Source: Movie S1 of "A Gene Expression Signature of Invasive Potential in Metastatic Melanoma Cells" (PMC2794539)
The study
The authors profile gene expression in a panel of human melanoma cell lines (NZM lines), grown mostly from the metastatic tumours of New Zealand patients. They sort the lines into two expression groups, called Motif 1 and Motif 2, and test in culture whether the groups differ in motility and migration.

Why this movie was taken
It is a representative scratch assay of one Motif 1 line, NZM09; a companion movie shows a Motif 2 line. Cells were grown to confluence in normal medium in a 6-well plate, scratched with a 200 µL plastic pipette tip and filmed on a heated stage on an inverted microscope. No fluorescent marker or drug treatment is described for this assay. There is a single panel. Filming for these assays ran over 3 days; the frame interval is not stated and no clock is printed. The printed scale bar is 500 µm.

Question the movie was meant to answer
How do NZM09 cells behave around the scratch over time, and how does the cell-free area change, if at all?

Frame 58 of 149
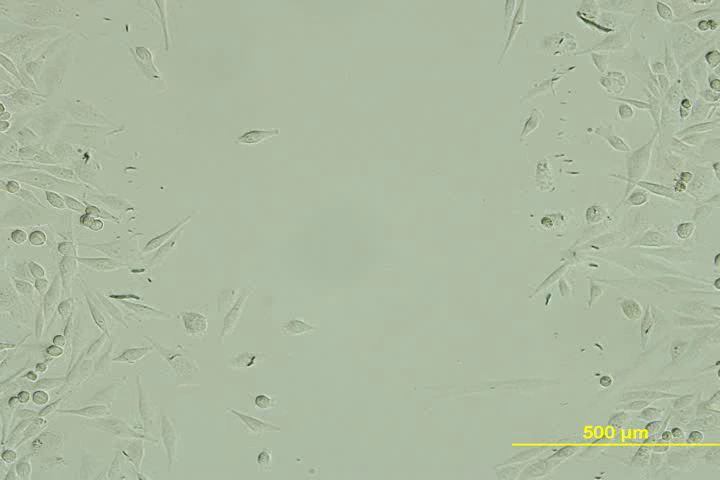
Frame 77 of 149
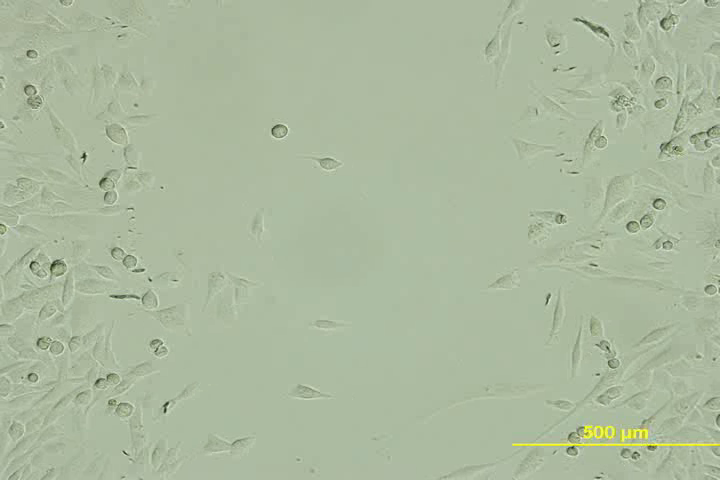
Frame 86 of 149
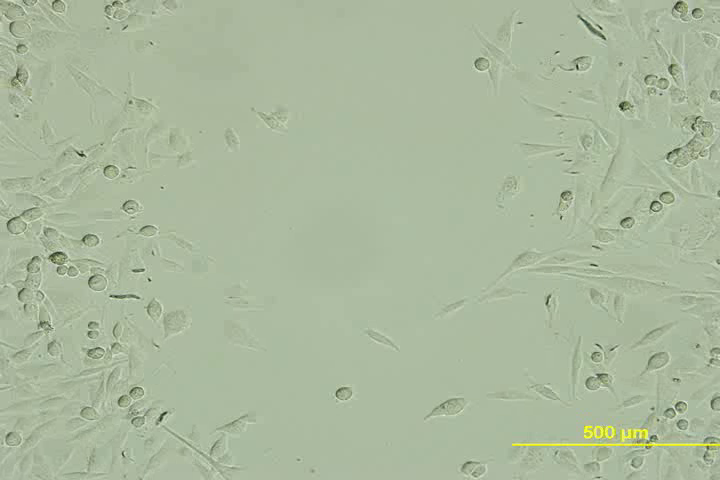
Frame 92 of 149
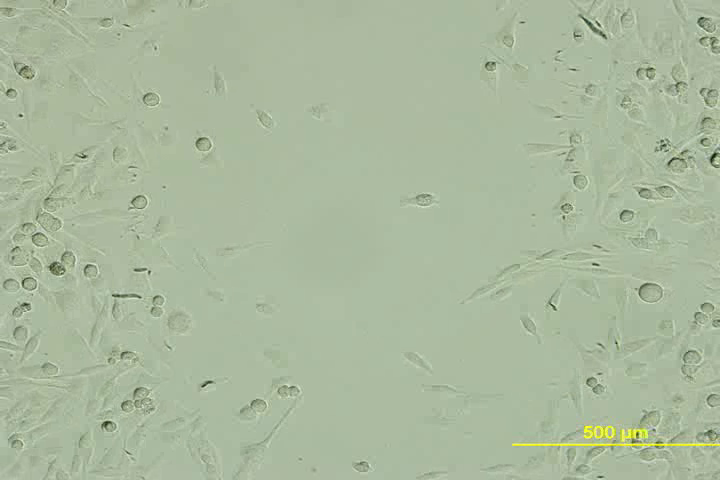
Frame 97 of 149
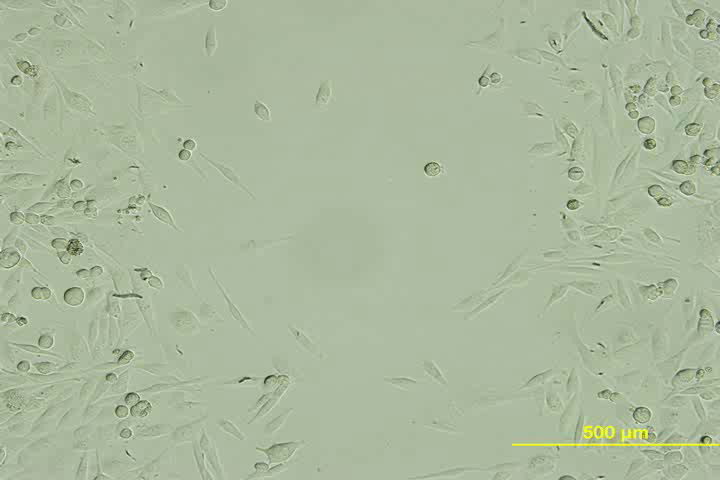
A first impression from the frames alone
A large, flat edge cell stays in place for about 75 frames without visible division. A broad, pale, rounded-flat cell moves into the gap between about frames 30 and 47, then stays within a few tens of micrometres of one spot from about frame 51 to 127 while neighbours overtake it, round and divide beside it. The notes mention a stationary spread cell only in passing. If the film spans three days, this is well over a day of arrested movement with no rounding in the sampled frames. A senescent or polyploid state, or strong adhesion, could cause this, and it would mean that edge cells differ greatly in behaviour. Identity is inferred from place and shape; its fate after frame 127 is unclear.

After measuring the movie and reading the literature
One broad melanoma cell stops moving, never divides
In one scratch test of a melanoma line, a single broad cell crawls into the gap, then stays within about 60 micrometres of one spot until the film ends and is never seen to divide, while at least three of six nearby gap cells divide.

What cannot be tested comes first: the film has no nuclear, cell-cycle or senescence marker, its frame interval is not given, and there is no second film of this line. The cause of the behaviour is therefore open.

The behaviour itself is real, in one cell of one movie. A broad cell at the left front travels 319 um between frames 20 and 47, then remains within 56 by 34 um from frame 51 to the last frame, 149. Every frame of that second period has been viewed close up, including gaps filled on re-checking. The outline changes gradually, no other cell replaces it, and it is not seen to round or divide. Frames 132-136 are the least certain because of crowding. Drift is at most 3 px, and the image of the cell keeps changing.

Of six other gap-side cells around it at frame 51, at least three divide by frame 78. One tracked spindle-shaped neighbour moves 359 um while this cell moves 21 um. If the film lasts three days, the cell is nearly still for about 48 hours. The companion film has a different frame count for the same stated duration, so those hours are an estimate.

Several results narrow the meaning. A neighbour also stood almost still over frames 51-75 and then divided, so stillness alone does not show arrest. Another cell went at least 40 frames undivided, and a debris-carrying cell had a stretch of 8 um in 24 frames. The automatic test for rounding was not decisive. The footprint is only about 1.5 times that of neighbours, from hand-chosen outlines. Contact with other cells coincides with the stop, but the cell did not restart beside open space.

A slow-cycling or quiescent cell in the tail of normal variation is the best guess, about 65%; senescence or polyploidy is about 22% and not excluded. The source paper's passages and Figures 2 and S3 report populations, not single cells. Spontaneous slow-cycling cells are known, although quiescent melanoma cells elsewhere migrated more, not less. What is new is one cell's history, which is of modest interest until all front cells are tracked with markers.

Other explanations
(a) Spontaneous senescent or polyploid cell, about 22%. For: broad, flat, no division. Against: only 1.5 times neighbour footprint, early migration, shape still changes; no marker. A very large round cell at frames 124-125 with a bar like a metaphase plate suggests big cells can divide here. Not excluded.
(b) Contact or local adhesion as the main cause of stopping, about 10%. For: forward movement ended as elongated cells met it at 47-52. Against: n of 1; open space lay to its right at 81-96 and it did not restart; does not explain absence of division. Adhesion untested.
(c) Different cells in turn, or a missed division, about 2%. Against: every frame of 51-149 viewed, neighbours' divisions caught. Crowding at 132-136 is the remaining weak point.
(d) Compression freeze or drift, below 1%.

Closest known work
Nearest opened: PMC6433297 (passages): spontaneous, long-lived but reversible slow-cycling cells among cycling cells in untreated culture. Same: a non-dividing cell among dividing ones. Differs: sensor-defined, and the passages read report no scratch or motility.
PMC12332017 (passages): quiescent label-retaining melanoma cells migrate MORE than others. Same: non-dividing melanoma cells. Differs: opposite motility, so it speaks against a simple quiescent-means-still reading.
PMC9160289 (passages): slow-cycling high-KDM5B melanoma state; forced genetically or chemically; no scratch movement in passages.
PMC10380821 (passages): lines typically contain giant, sometimes senescent cells; size and nuclear criteria not met or not visible here.
PMC6199859 (passages): flat, non-dividing polyploid A549 cells, but drug-induced and at least three-fold wider.
PMC8703172 (abstract only): spontaneous quiescence in prostate cancer cells.
Left as new: only this one cell's path, migration then a lasting stop without division, in NZM09.

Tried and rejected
Automatic segmentation merged the focal cell with neighbours, so centroids were hand-read. The contrast test for rounding overlapped, so absence of division rests on viewing. A full neighbour division-to-division time could not be obtained: tracks were lost in crowding and debris may change cells. Identity before about frame 20, including a round cell over the presumed focal cell at frames 3-8, is not secure. Contact as a full explanation was dropped because the cell did not restart beside open space. No NZM9 doubling-time paper found.

